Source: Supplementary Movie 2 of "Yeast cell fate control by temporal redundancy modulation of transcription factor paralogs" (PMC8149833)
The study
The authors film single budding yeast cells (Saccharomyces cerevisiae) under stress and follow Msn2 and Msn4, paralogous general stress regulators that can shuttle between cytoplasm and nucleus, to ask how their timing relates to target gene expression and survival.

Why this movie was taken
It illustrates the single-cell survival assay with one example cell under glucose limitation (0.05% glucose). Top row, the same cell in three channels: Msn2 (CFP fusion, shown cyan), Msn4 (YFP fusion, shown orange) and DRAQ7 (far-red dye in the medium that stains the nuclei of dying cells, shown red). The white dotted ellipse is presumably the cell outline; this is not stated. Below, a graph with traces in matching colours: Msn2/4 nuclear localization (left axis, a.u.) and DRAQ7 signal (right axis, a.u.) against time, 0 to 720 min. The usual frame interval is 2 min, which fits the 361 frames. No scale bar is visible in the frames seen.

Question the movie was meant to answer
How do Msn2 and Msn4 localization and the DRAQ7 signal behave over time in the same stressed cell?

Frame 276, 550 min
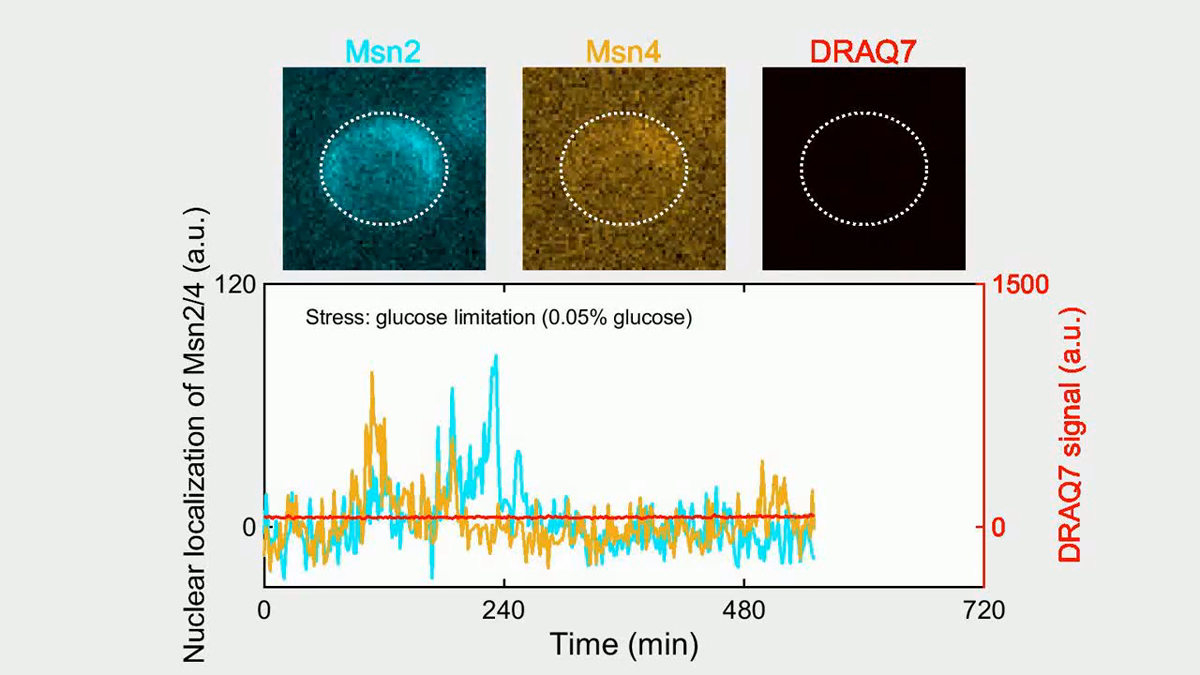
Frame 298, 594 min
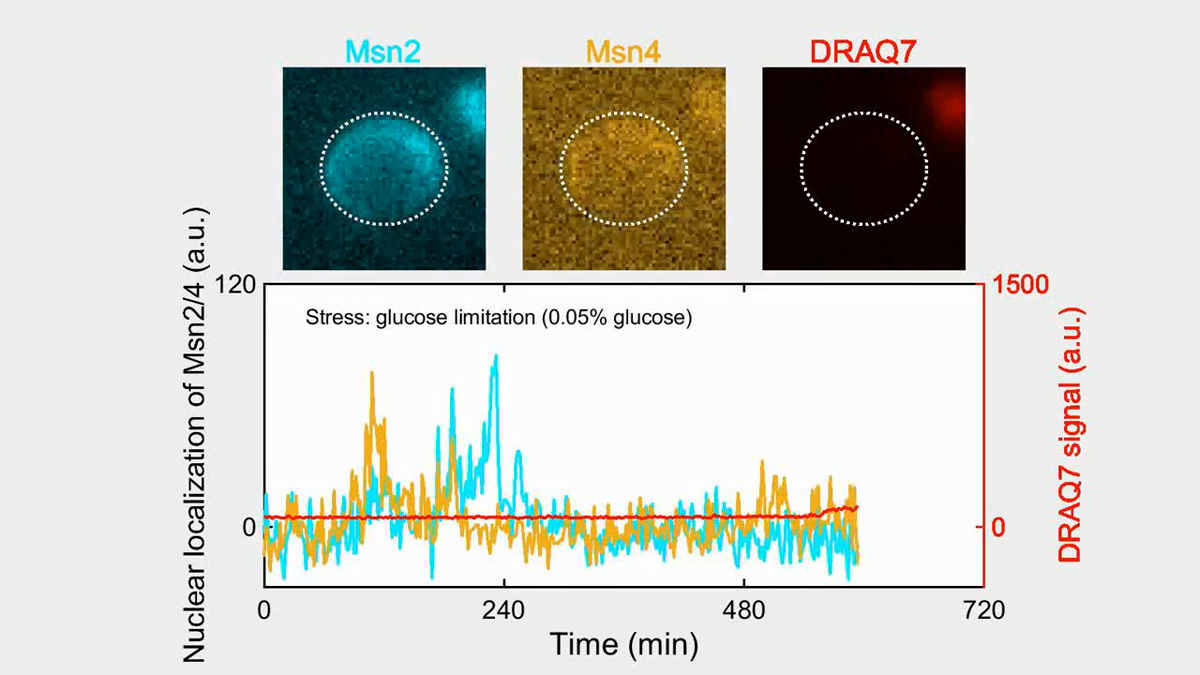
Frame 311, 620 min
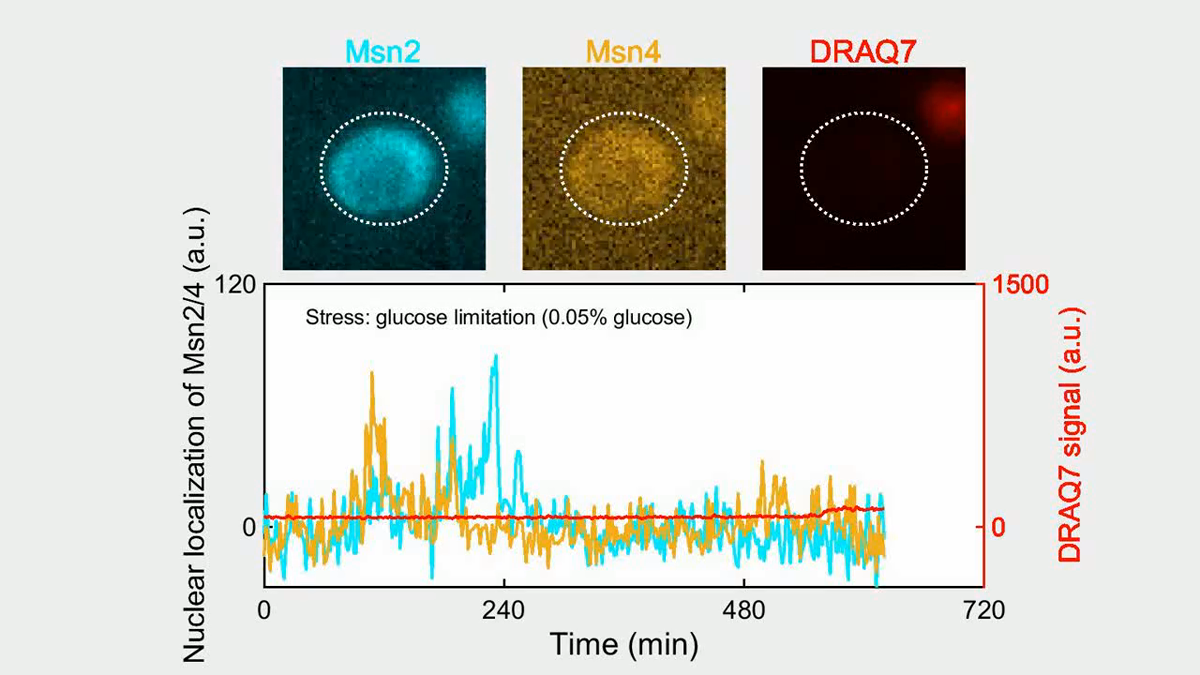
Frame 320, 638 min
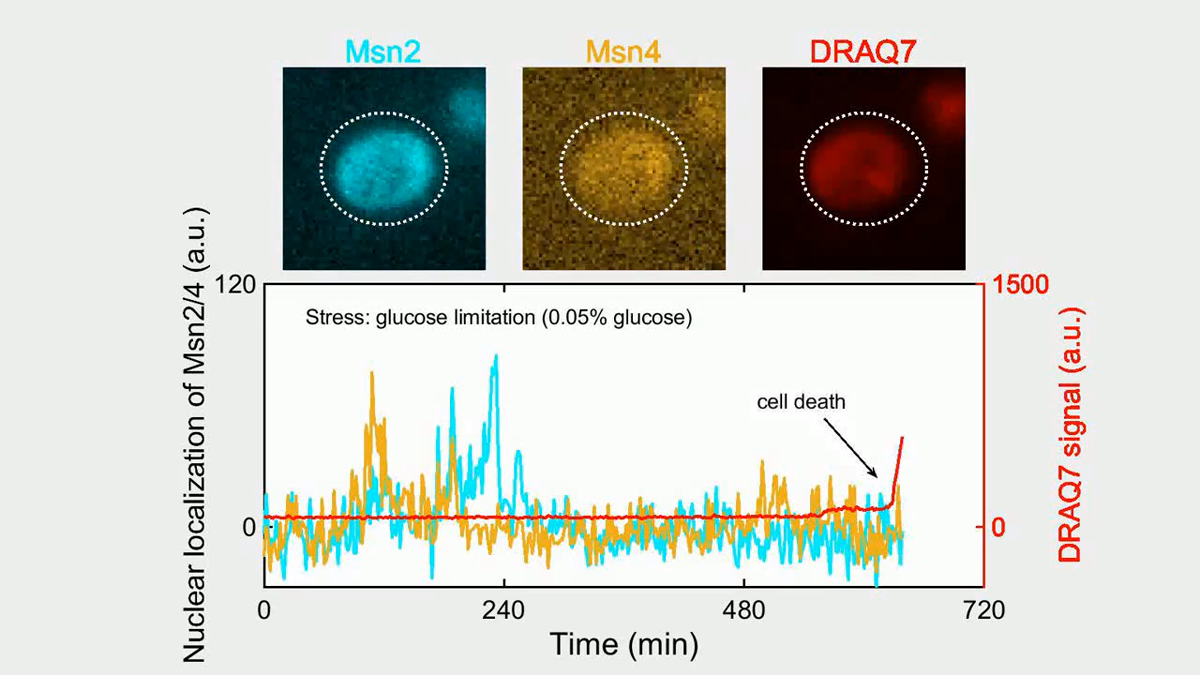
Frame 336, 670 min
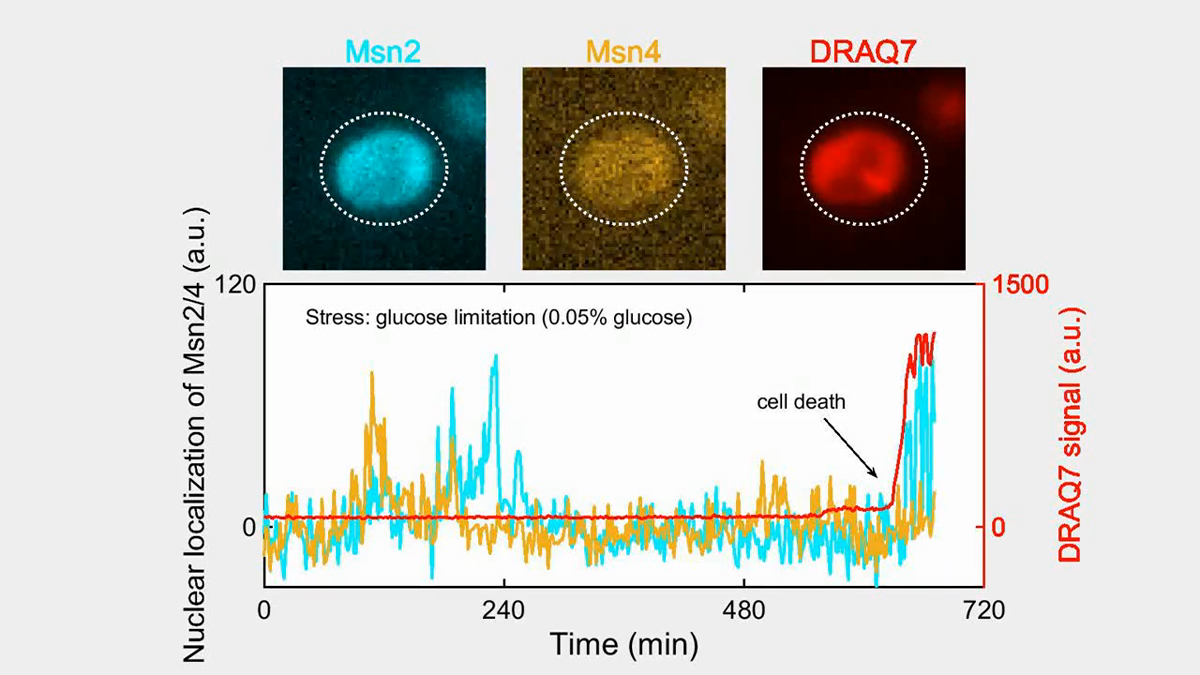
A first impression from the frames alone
The cell contracts about 30 minutes before its membrane admits dye. Seen: the body pulls away from its long-stable outline from about 596 min, is about 30% smaller in projected area by 620 min and about 45% smaller by 638 min. DRAQ7 breaks steeply upward only after about 628 min. The crescent is replaced by an even fill during the contraction. Inference: loss of turgor, ion homeostasis or the vacuole precedes loss of the dye barrier, so DRAQ7 marks a late step and volume loss is an earlier death marker. Tilting or loss of focus could reduce projected area but would not easily leave such a sharp, lasting smaller body.

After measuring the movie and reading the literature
Starving yeast cell shrinks before death dye enters
In one starving yeast cell, the glowing cell body shrank in two steps to about half its projected area, and most of that loss came before a dead-cell dye flooded in; a neighbouring cell did not show the same half-hour lead, and shrinkage at yeast death was already known.

The decisive tests, brightfield or z-stack volume and many dying cells aligned on dye onset, cannot be run on this file, and the one other dying cell in view does not show the lead. The claim is therefore about one cell.

That cell, in 0.05% glucose, fills its dotted outline until about ten hours, then pulls in. I measured half-maximum area at three thresholds in CFP, half-maximum area in YFP, and the steepest radial gradient. All agree on a large lasting fall. CFP area is 0.76 of baseline by 602 min, 0.66 by 620 and 0.55 by 638, matching the first reader's figures. The onset is called at 598-600 in CFP, only at 614 in the noisier YFP, and the edge radius was already drifting down from about 574. There are two steps, about 596-602 and 618-632.

DRAQ7 begins to climb at 624 and steeply at 628 (plotted curve). About four fifths of the area loss is done by 626. The small plotted rise at 558-580 is mostly glow from the dye-positive neighbour. A further interior rise of about 1.5% of plateau comes with the first contraction; in block-compressed video I cannot say whether it is dye. So contraction precedes bulk dye entry, not necessarily the first leak.

Optics are an unlikely main cause: the edge stays equally sharp, shrinkage is near isotropic, and the late DRAQ7 body has the same small size. But the neighbour dims near 600 and 620, so a small focus change may shape the timing. Half-maximum area falls falsely around a nuclear pulse in Movie 1, and the edge radius by 12%; no nuclear spot is present here. The label outlines protoplast, so retraction inside the wall is not separated from whole-cell shrinkage.

The half-cropped neighbour compacts only one to two frames before its dye. The other three movies have no dye.

The source paper takes the sharp DRAQ7 rise as death and, in passages searched, never mentions size; Fig. 3c shows the small late body without comment; Supplementary Figs. 5 and 6 plot no size. Kato et al. (PMC8689514) already reported that dying yeast shrink 25-28% in area in parallel with PI, in hourly frames. Photo-oxidized yeast and peptide-treated Candida shrink as they permeabilize. What is left as new is the order and the two steps, in one cell. Turgor loss through an early ion leak is inference; pump failure and vacuole rupture are equally untested. The authors' 1,676 cells could settle it.

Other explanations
Probabilities overlap; several can hold together.
1. Focus shift or tilt as the main cause (about 10%). Against: edge width constant, shape near isotropic, permanent. For: the neighbour changes near 600 (CFP peak 149 to 134, area 1,321 to 1,437 px) and from 620; may affect the timing of the steps.
2. Retraction inside an unchanged wall (plasmolysis) rather than whole-cell shrinkage (about 30%): the label shows protoplast, not wall. Not separable without brightfield. Relabelling by a nuclear pulse (under 5%): it fakes shrinkage in Movie 1, but no nuclear spot is seen here.
3. Display autoscaling (under 5%): background falls as the cell brightens, but the gradient edge does not depend on gain.
4. Slow dye leak starting with the contraction (about 25%): the 1.5% interior step at 598-602. Would make shrinkage and first permeabilization simultaneous. Not excluded.
5. Vacuole rupture first (about 20%): dim interior with bright crescent and two steps fit, but evening mostly follows the first contraction; no vacuole marker.
6. Phototoxicity as a contributing trigger (unquantified): the authors name photo-toxicity in their time course, and photo-oxidized yeast lose volume as they permeabilize (PMC6230929).

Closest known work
PMC8689514 (Kato 2021, opened in full), the nearest: same species; dying cells shrink 25-28% in area in parallel with PI; under 1% of survivors shrink over 10%; proposes shrinkage as a reference point for death and raises vacuoles. Differs: stationary phase, phase contrast, 1-h frames (a 30-min lead cannot be resolved), smaller loss than the 47% here. Left as new: order at 2-min resolution and two steps, in 1 cell.
PMC6230929 (opened, passages): photo-oxidized S. cerevisiae; sudden volume fall with content release, ascribed to turgor loss through permeabilization; simultaneous, so it speaks against a general lead.
PMC5333355 (opened, passages): Candida albicans with a peptide; 35% size loss in parallel with PI; also simultaneous.
PMC8594939 (opened, passages): starving single yeast, premature death; passages retrieved give no shrinkage or dye order.
PMC7644884 (search result only): apoptotic shrinkage theory.

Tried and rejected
Total CFP conservation: abandoned, because per-frame display scaling and compression make gain unreliable; the noise-normalised total rises about two-fold and cannot be trusted. A global video refresh as cause of the 600-min step: detected refresh frames are 2, 13, 181 and 361 only, though local block updates remain. The plotted DRAQ7 rise at 558-580 as early death: set aside as mostly neighbour glow. Half-max area as sole measure: rejected, because it falls 32% around a nuclear pulse in Movie 1; the gradient edge was added, and it too fell 12% there. Neighbour as a repeat of the lead: tried and failed.

